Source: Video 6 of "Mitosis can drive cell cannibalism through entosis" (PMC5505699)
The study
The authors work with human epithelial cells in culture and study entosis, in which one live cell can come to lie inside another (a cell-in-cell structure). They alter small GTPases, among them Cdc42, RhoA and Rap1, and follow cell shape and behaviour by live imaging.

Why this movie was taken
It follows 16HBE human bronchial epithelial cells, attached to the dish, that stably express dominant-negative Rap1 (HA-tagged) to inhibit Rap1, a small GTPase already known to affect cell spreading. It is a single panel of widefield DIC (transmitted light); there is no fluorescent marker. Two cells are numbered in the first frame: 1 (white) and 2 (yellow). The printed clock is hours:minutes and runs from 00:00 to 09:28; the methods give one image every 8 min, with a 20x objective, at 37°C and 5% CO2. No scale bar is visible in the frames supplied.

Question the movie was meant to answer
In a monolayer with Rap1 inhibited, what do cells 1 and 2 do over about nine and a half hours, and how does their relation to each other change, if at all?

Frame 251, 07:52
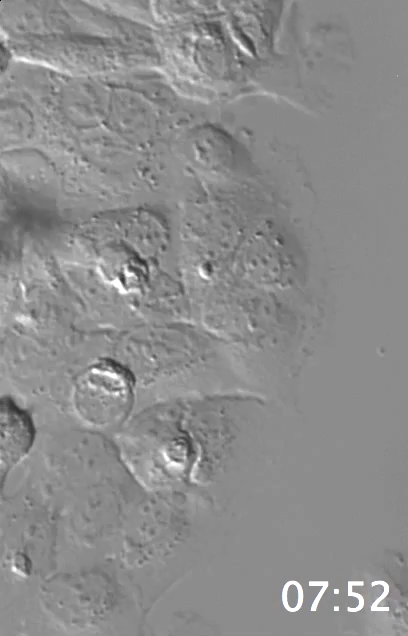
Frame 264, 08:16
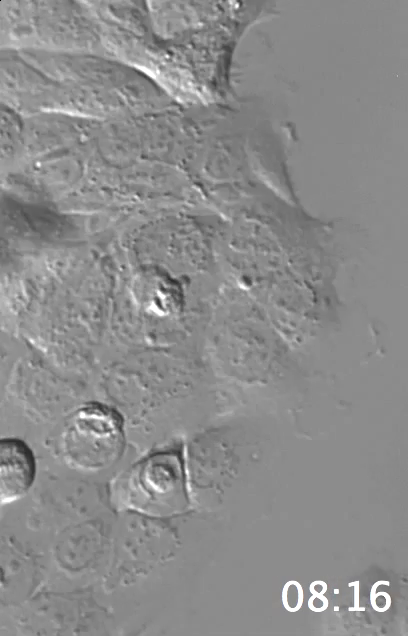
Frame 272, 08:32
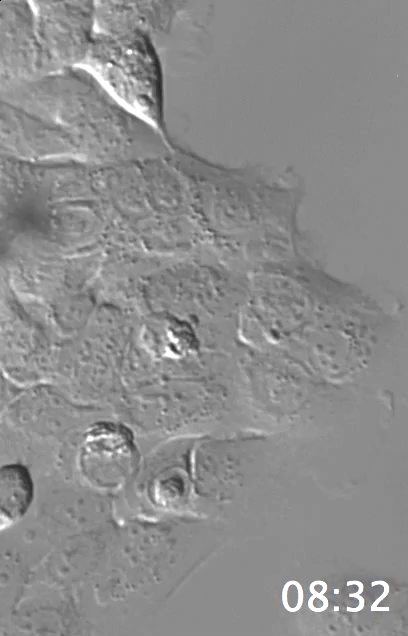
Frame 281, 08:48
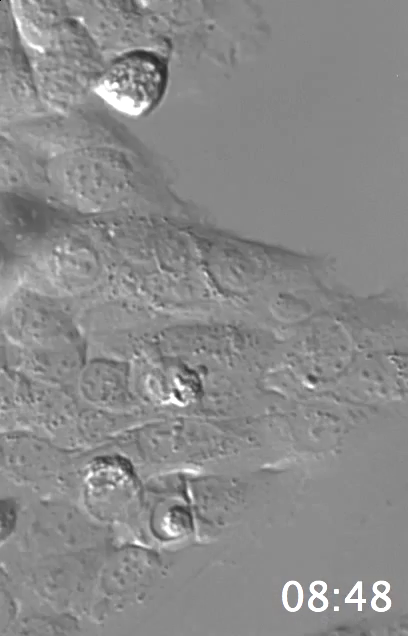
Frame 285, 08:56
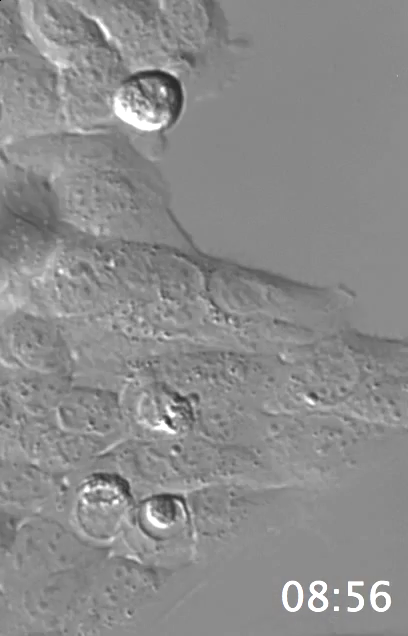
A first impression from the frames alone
Ordered sequence: host contracts, inner cell compacts, then a clear vacuole opens as the host relaxes. Seen: after hours with little change, cell 2's border steepens and its footprint becomes angular at 07:44, in the same interval that the inner body narrows. The host is a small wedge by 08:16 and relaxes by 08:24-08:32. Only then does a clear space ring the core (08:40-08:56). Inference: host contraction may trigger inner-cell compaction mechanically, a common signal may contract both, or death of the inner cell may alter the host. When the wall is released, fluid may enter the vacuole. Upper-sheet crowding occurs at the same time and could drive all of it. The notes describe these steps but do not ask which causes which.

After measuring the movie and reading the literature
Swallowed cell shrivels before its host is smallest
In the one pair measured, the swallowed cell abruptly shrivels about 24 minutes or more before its host is smallest, and a clear ring is already forming while the host is still small; host shrinking and re-flattening around a dying inner cell has been described before, and what causes what was not tested.

A daughter of cell 1 lies inside cell 2; the paper's Fig 5e outlines both up to 06:40. The first reader saw the host contract, the inner cell compact, and a clear space open only as the host relaxed. The parts are there, but the order is not as given. Cause cannot be tested: there is one pair, no dye, and one image per 8 minutes.

The inner body's contrast is 16-21 from 06:40 to 07:36, then 35.7 at 07:44 and 41.4 at 07:52. A neighbouring nucleus, the whole field and a debris-laden cell do not jump, so focus and gain are excluded. Traced host area is 4440 px2 before this step and 4487 after it; a second tracing on shuffled crops gave 4400 and 4384. The host is smallest at 08:08 in the first tracing and 08:24 in the second, 24-40 minutes later and 15-19% smaller. The tracings correlate at 0.97 but share one tracer.

Some measurements go the other way. Host area fell by 16-19% from 07:12 to 07:20 and the host narrowed sideways before compaction. The border steepens in the very interval in which the inner body compacts. An earlier mechanical push is therefore not excluded, although borders were equally steep at 06:16-06:56 without effect. Area also swings in single steps, so chance host movement is a live rival.

The ring drops below background at 08:16, before the area rise at 08:32, and then deepens. The host does not relax cleanly: area falls again at 08:40-08:48.

By eye, 2 of 5 other movies (Videos 1 and 8) show compaction or ring opening in a spread host, 1 is ambiguous and 2 do not test it. Their contrast rises were gradual and host area was not measured, so this is weak support.

The best reading, for this pair, is that the enclosed cell condenses, probably dying, before its host is smallest. The source paper shows dying inner cells with LC3 and LAMP1 (Fig 1n), shrunken cores in clear space (Fig 2i) and a shrinking corpse (Fig 6h), but I found no account of host shape. PMC5624876 already reports that the inner cell shrinks, the host then shrinks and rounds, and later flattens, over hours. Only the finer timing is left as new, in one pair.

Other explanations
1. Host contraction squeezes the inner cell (first reader). For: area fell 07:12-07:20 and the host narrowed sideways before 07:36; steep junction at 07:44. Against: area flat across the jump, minimum 24-40 min later; steep borders at 06:16-06:56 without compaction; spread hosts in Videos 1 and 8 by eye. About 13%.
2. A common signal acts on both. For: border steepening in the same 8-min interval. Against: nothing specific; untested. About 10%.
3. Crowding by the upper sheet. For: the sheet presses down late. Against: inner-body distance to the debris-laden cell was steady through compaction (97, 97, 94 px) and short (about 54 px) only by 08:40, with tracker noise of 10 px or more. About 5% for compaction; possible for late host shape.
4. Ordinary host shape fluctuation, no linked response. For: area swung 4384-5702 px2 in single steps (07:12, 07:52) and there were earlier angular phases. One pair cannot exclude it. About 12%; compaction itself would stand.
5. Focus shift or display gain. Rejected by controls.

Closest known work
PMC5624876 (opened, passages), nearest: in adherent A431 and MCF7 (13 MCF7 pairs by time-lapse) the inner cell shrinks from stage II; the host is flat at I-II, shrinks and rounds at III-V, then flattens again. Same: inner shrinkage, then host shrinkage, then re-flattening. Differs: stages last 1, 7, 3, 3 and >24 h, untreated tumour lines. What is left as new is only the finer timing, tens of minutes, in one DN-Rap1 16HBE pair.
PMC7822940 (opened, passages): MCF10A at 10-min intervals; acidification, inner death, degradation, with LC3 usually before death. No host-shape sequence in the passages read.
PMC10787830 (opened, passages): contact, internalisation, degradation; no host contraction in the passages read.
PMC5505699 (source, opened): inner death and fates, as above.

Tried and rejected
Host outlines were retraced on shuffled crops: the order of jump and minimum held, but the minimum moved from 08:08 to 08:24 and the 08:24 and 08:48 values fell by about 570 and 430 px2. Host area in Video 8 could not be traced reliably, as its granular borders merge with neighbours. Core diameter from the shear profile did not discriminate. The ring fit is unreliable at 07:44-08:00. The debris tracker is noisy. Core SD in Video 8 rose only from about 50 to 61 and in Video 1 from 34 to 44 to 52, with no abrupt step like Video 6, so those movies rest on the pictures. Cross-correlation was not done: one pair of short series.

